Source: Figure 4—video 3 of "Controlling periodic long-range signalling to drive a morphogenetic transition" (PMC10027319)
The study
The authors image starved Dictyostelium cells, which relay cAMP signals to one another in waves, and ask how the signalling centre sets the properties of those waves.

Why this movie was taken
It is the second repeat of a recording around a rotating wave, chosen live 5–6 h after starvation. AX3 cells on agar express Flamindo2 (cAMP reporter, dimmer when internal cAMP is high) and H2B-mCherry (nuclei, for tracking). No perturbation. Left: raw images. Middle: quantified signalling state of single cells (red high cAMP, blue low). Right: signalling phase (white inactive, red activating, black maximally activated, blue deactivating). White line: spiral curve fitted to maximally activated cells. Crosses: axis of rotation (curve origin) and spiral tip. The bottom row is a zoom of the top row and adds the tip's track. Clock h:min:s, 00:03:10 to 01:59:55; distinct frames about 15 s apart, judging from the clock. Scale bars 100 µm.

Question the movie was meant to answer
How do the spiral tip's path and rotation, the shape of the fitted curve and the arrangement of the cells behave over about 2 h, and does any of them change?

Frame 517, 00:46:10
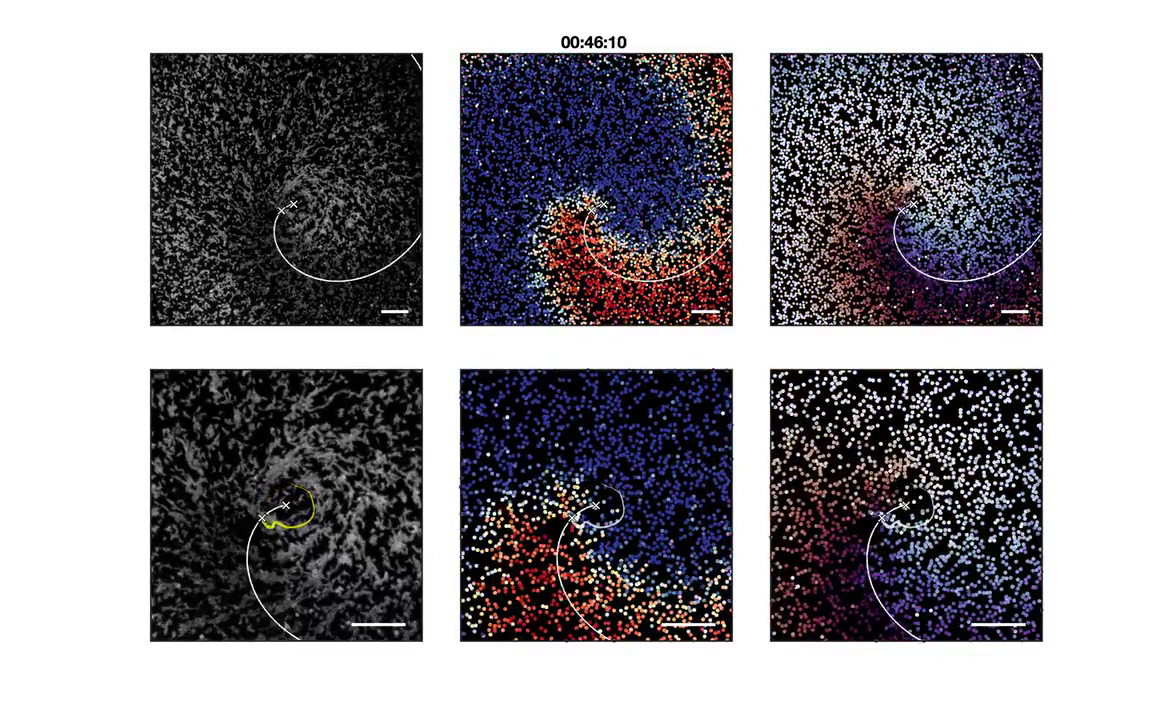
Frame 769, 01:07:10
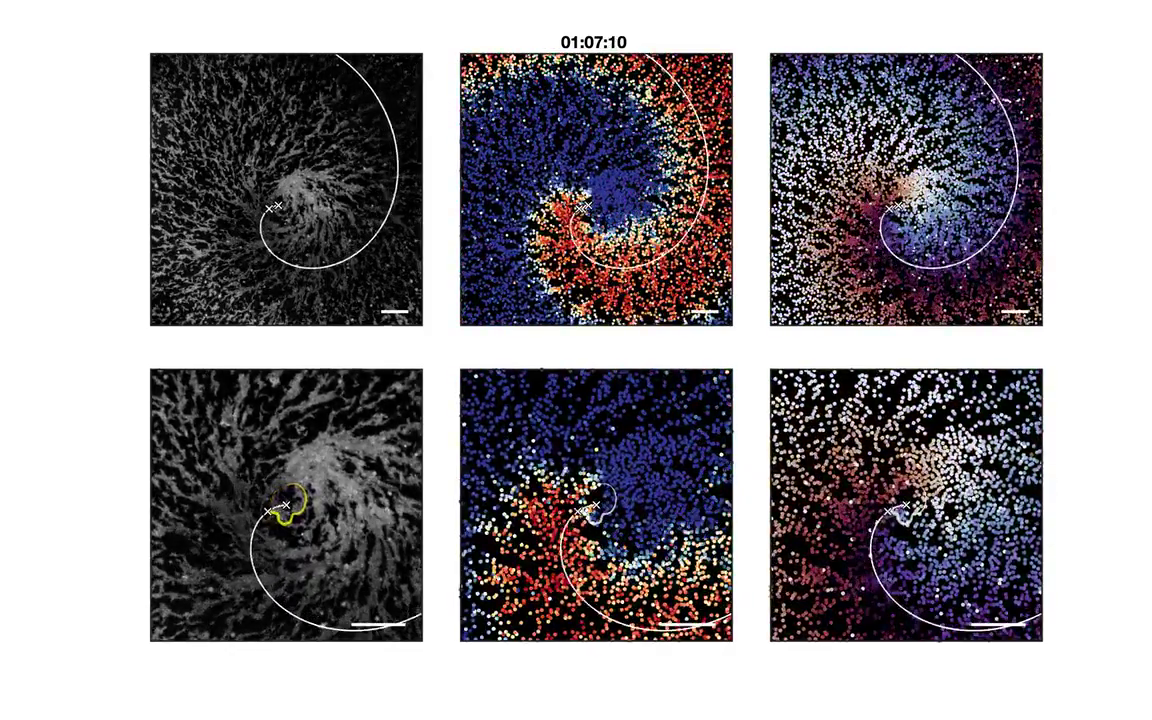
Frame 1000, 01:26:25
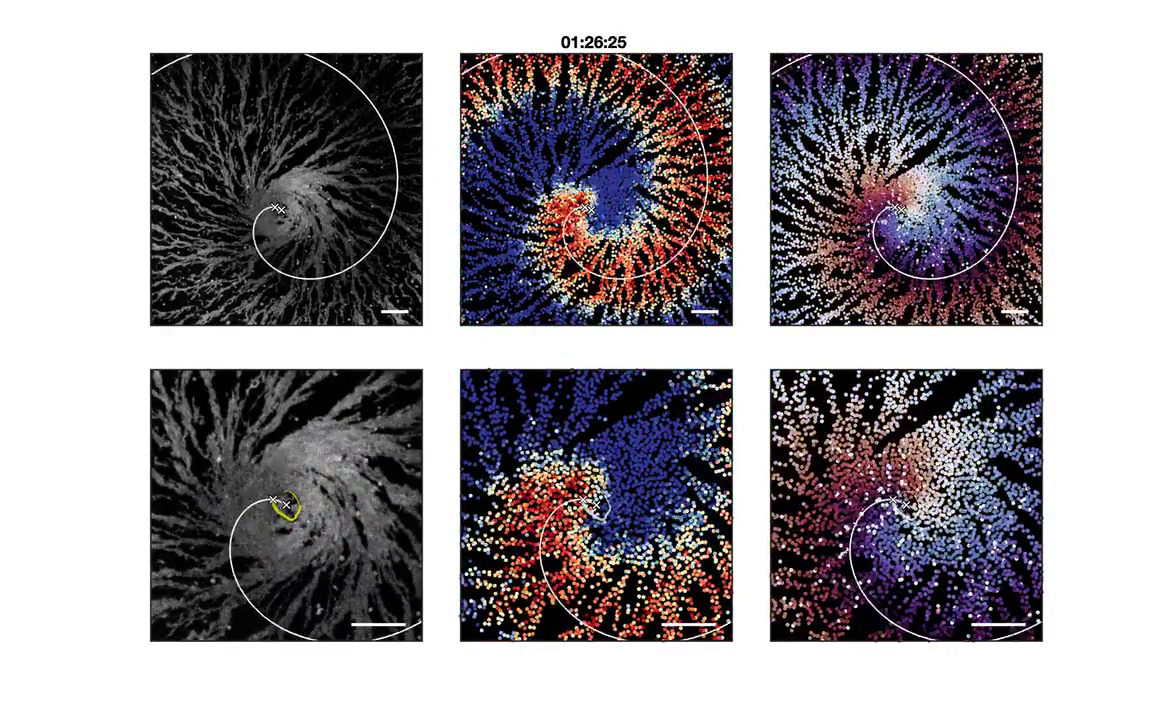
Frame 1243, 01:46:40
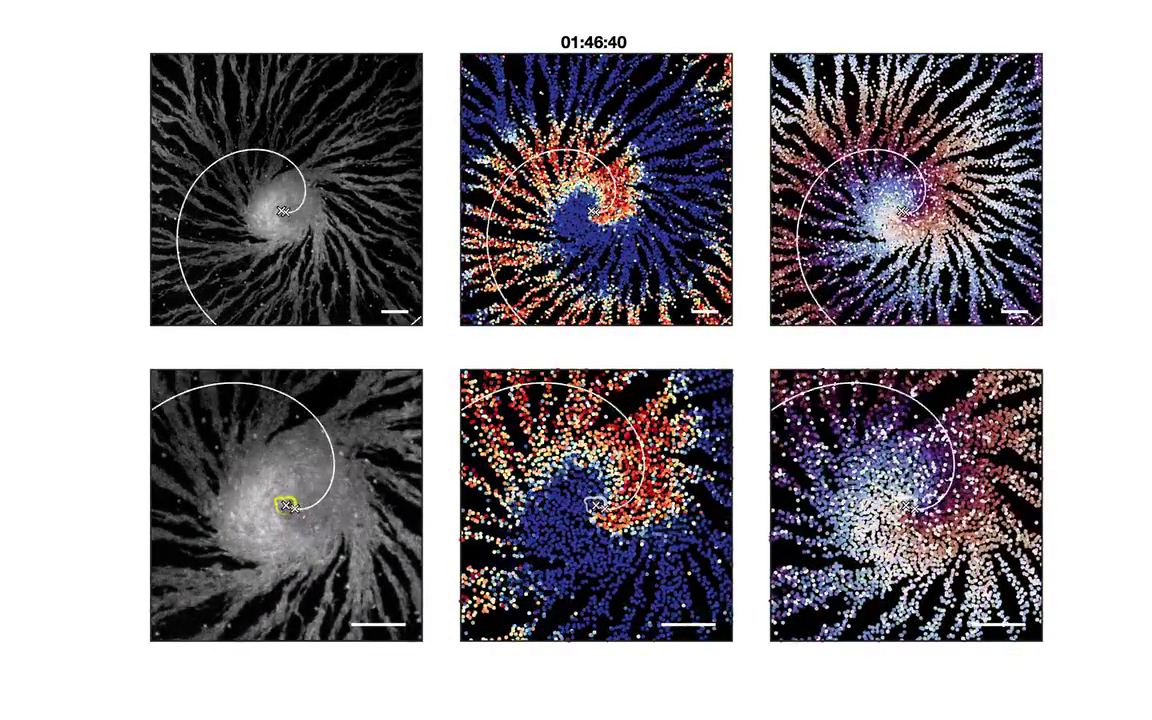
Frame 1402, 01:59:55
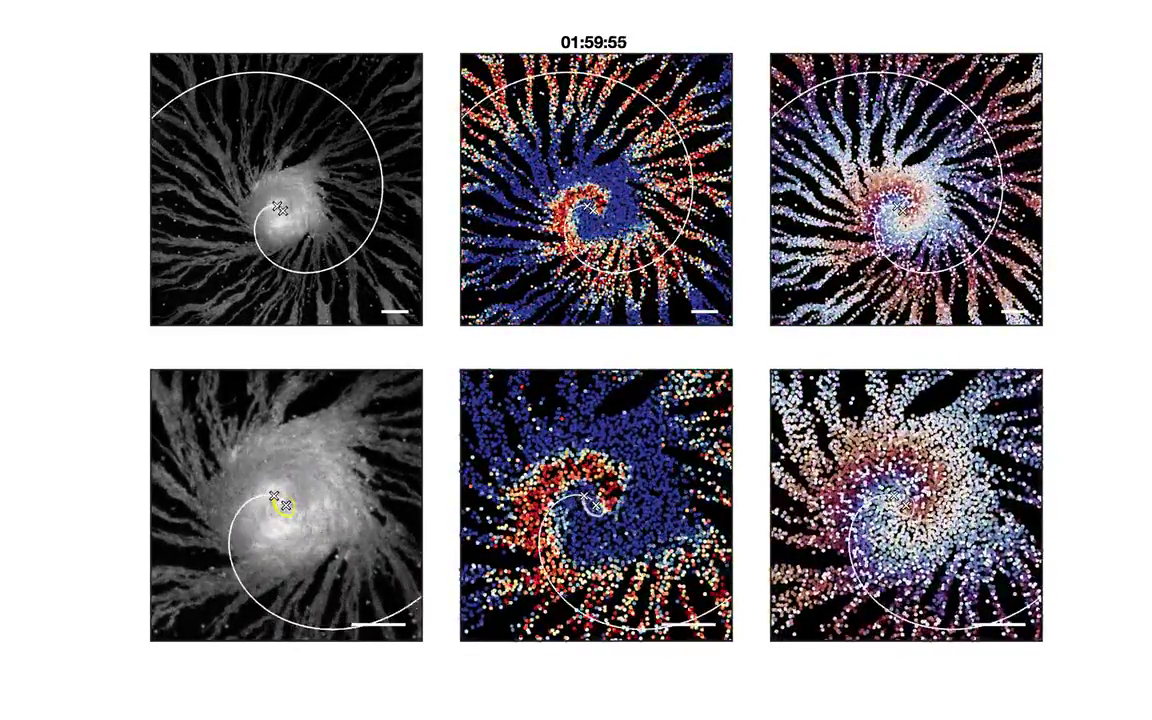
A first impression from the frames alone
The tip may pass from a core set by refractoriness to circling a real hole, then be released when the hole fills. Seen: early on the tip circles a core full of evenly spread cells. By about 01:07–01:13 a small cell-poor gap has opened and the tip loop closely outlines it. The gap then shrinks and is nearly gone by 01:46. The period stays near 3.7 min over part of this interval, and quickening resumes in the centre only around and after filling. Established for excitable media: a wave pinned to an obstacle can turn at a period set by the obstacle, and can change rhythm when freed. Inference: the late inner speed-up could be such a release and not a new developmental change.

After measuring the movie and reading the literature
Signal tip rides a shrinking ring of cells
In three of three recordings of gathering slime mould cells, a sparse disc opened at the centre of the rotating signal and the wave tip circled near its edge as both shrank, but hole size did not set the rhythm and filling the hole did not reliably speed it up.

Cause cannot be settled from these movies: nobody made or filled the natural hole. What follows is timing and geometry in one movie, two repeats and one block experiment.

When starved Dictyostelium cells organise a rotating cAMP wave, the tip of the wave circles a small core. The first reader proposed that a hole opens there at 67-73 min, that the tip becomes tied to it, and that filling it releases the tip and quickens the rhythm.

The hole is real but older. Raw frames show a sparse disc inside the tip loop. Relative cell cover falls from about 0.9 in the first 14 min to 0.47 at 42 and 0.31 at 75 min, and recovers to 1.12 at 105 min. It forms inside an already shrinking loop, with no switch. In 3 of 3 recordings the loop lies on average 4.0-6.5 µm from an independently defined edge. Closer following is not established: after removing the shared shrinkage the correlation is 0.56, 0.01 and 0.73, cycle-to-cycle changes agree only in this movie, and outlines do not match by angle in the repeats. The angle test is weak even around a solid block (0.27).

The hole does not behave as the clock. The period falls from about 4.4 to 3.8 min while the disc deepens, then stays near 3.7 min between 79 and 105 min although the loop shrinks from 31 to 18 µm. Around one agarose block the period falls from 4.30 to 3.85 min with the loop almost steady.

The late quickening is genuine here and starts at the centre: 3.73 to 3.42 min at 20-45 µm between 100 and 116 min, while at 180-240 µm it shows only by 116 min. Its start coincides with filling, which counts against my reading. But the second recording fills at 76-84 min and later slows, and the first slows while filling and quickens only at the end. At most 1 of 2 repeats agrees.

The source paper already reports the ring, the central density dip, joint contraction, pinning to model holes and real blocks, and that contraction follows progression and does not drive it. It also describes disorder after the ring closes, which may explain the late change but was not tested here. Searches found no natural-hole release in Dictyostelium. Still open is whether the radius shoulder at 42-75 min is mild self-made pinning, and whether final filling quickens the centre.

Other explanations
1. Obstacle-set period with release on filling (first reader): about 7%. For: inner period 3.73 to 3.42 min, starting about 104 min, as inner density recovers at 101-105 min. Against: period unchanged while the loop shrinks 42%; video 2 fills at 76-84 min, reaches its minimum (3.22 at 84) as a continuation of the earlier fall, then lengthens to 3.46-3.50 by 112-116; video 1 slows during filling; block movie.
2. Passive geometric pinning that holds up tip radius but not period: about 35%, compatible with the best explanation. For: shoulder at 42-75 min while the paper's predicted stable radius is lower (about 28 against 40 µm, read off Figure 5 supplement 1); detrended edge-loop r = 0.56 here and 0.73 in video 2. Against: 0.01 in video 1; cycle differences -0.19 and 0.14 in the repeats; no shape match by angle in the repeats; little shoulder in the other two.
3. Late quickening as the start of the disordered phase that precedes multi-armed waves: about 40% for the late part only. For: the paper places destabilisation after ring closure, around 2 h; fitted curve lags the inner red tip by 117 min. Not tested.
4. Overlay or fit artefact: excluded for the hole at 42-83 min by raw frames; limits claims inside 10 µm and after about 86 min.

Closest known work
PMC10027319 (source, opened): nearest. Same recordings, ring, density dip, contraction, pinning to model holes and real blocks. Left over as new: only an earlier date for the sparse disc in this recording, the edge-loop distances, and the timing of the central quickening against filling.
PMC4938087 (opened, spiral passages): cAMP spirals lost near a latrunculin source; no hole or pinning in those passages.
PMC9411171 (abstract opening only): fixed circular obstacle and simulated spirals.
PMC4764807 (abstract opening only): unpinning of scroll waves by field pulses in a cardiac model.
PMC6195347 (abstract opening only): dragging cardiac spiral cores with light.
PMC2699541 (abstract opening only): where Dictyostelium spirals form; no core hole mentioned.

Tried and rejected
Cross detection in one panel failed against bright cells; replaced by the overlay common to three panels. First per-cycle masking leaves halos after 86 min; late size not used. Best-step radius in the overview panel locked onto the masked cross (11 µm) or the outer ring; its edge-loop correlations (-0.57, 0.49, 0.07) are therefore not used, though they do not support the match. Loop-scaled edge is partly circular; replaced by a loop-independent edge, which weakened the claim of close following. Video 1 tip radius after 88 min is unreliable (no yellow track); fixed-radius density used. Figure 9 sizes in a check used a wrong bar length (68 px, should be about 32); only relative radius and period are used, and the measured hole also shrinks late there. Ring 20-45 µm periods before about 40 min are noise.

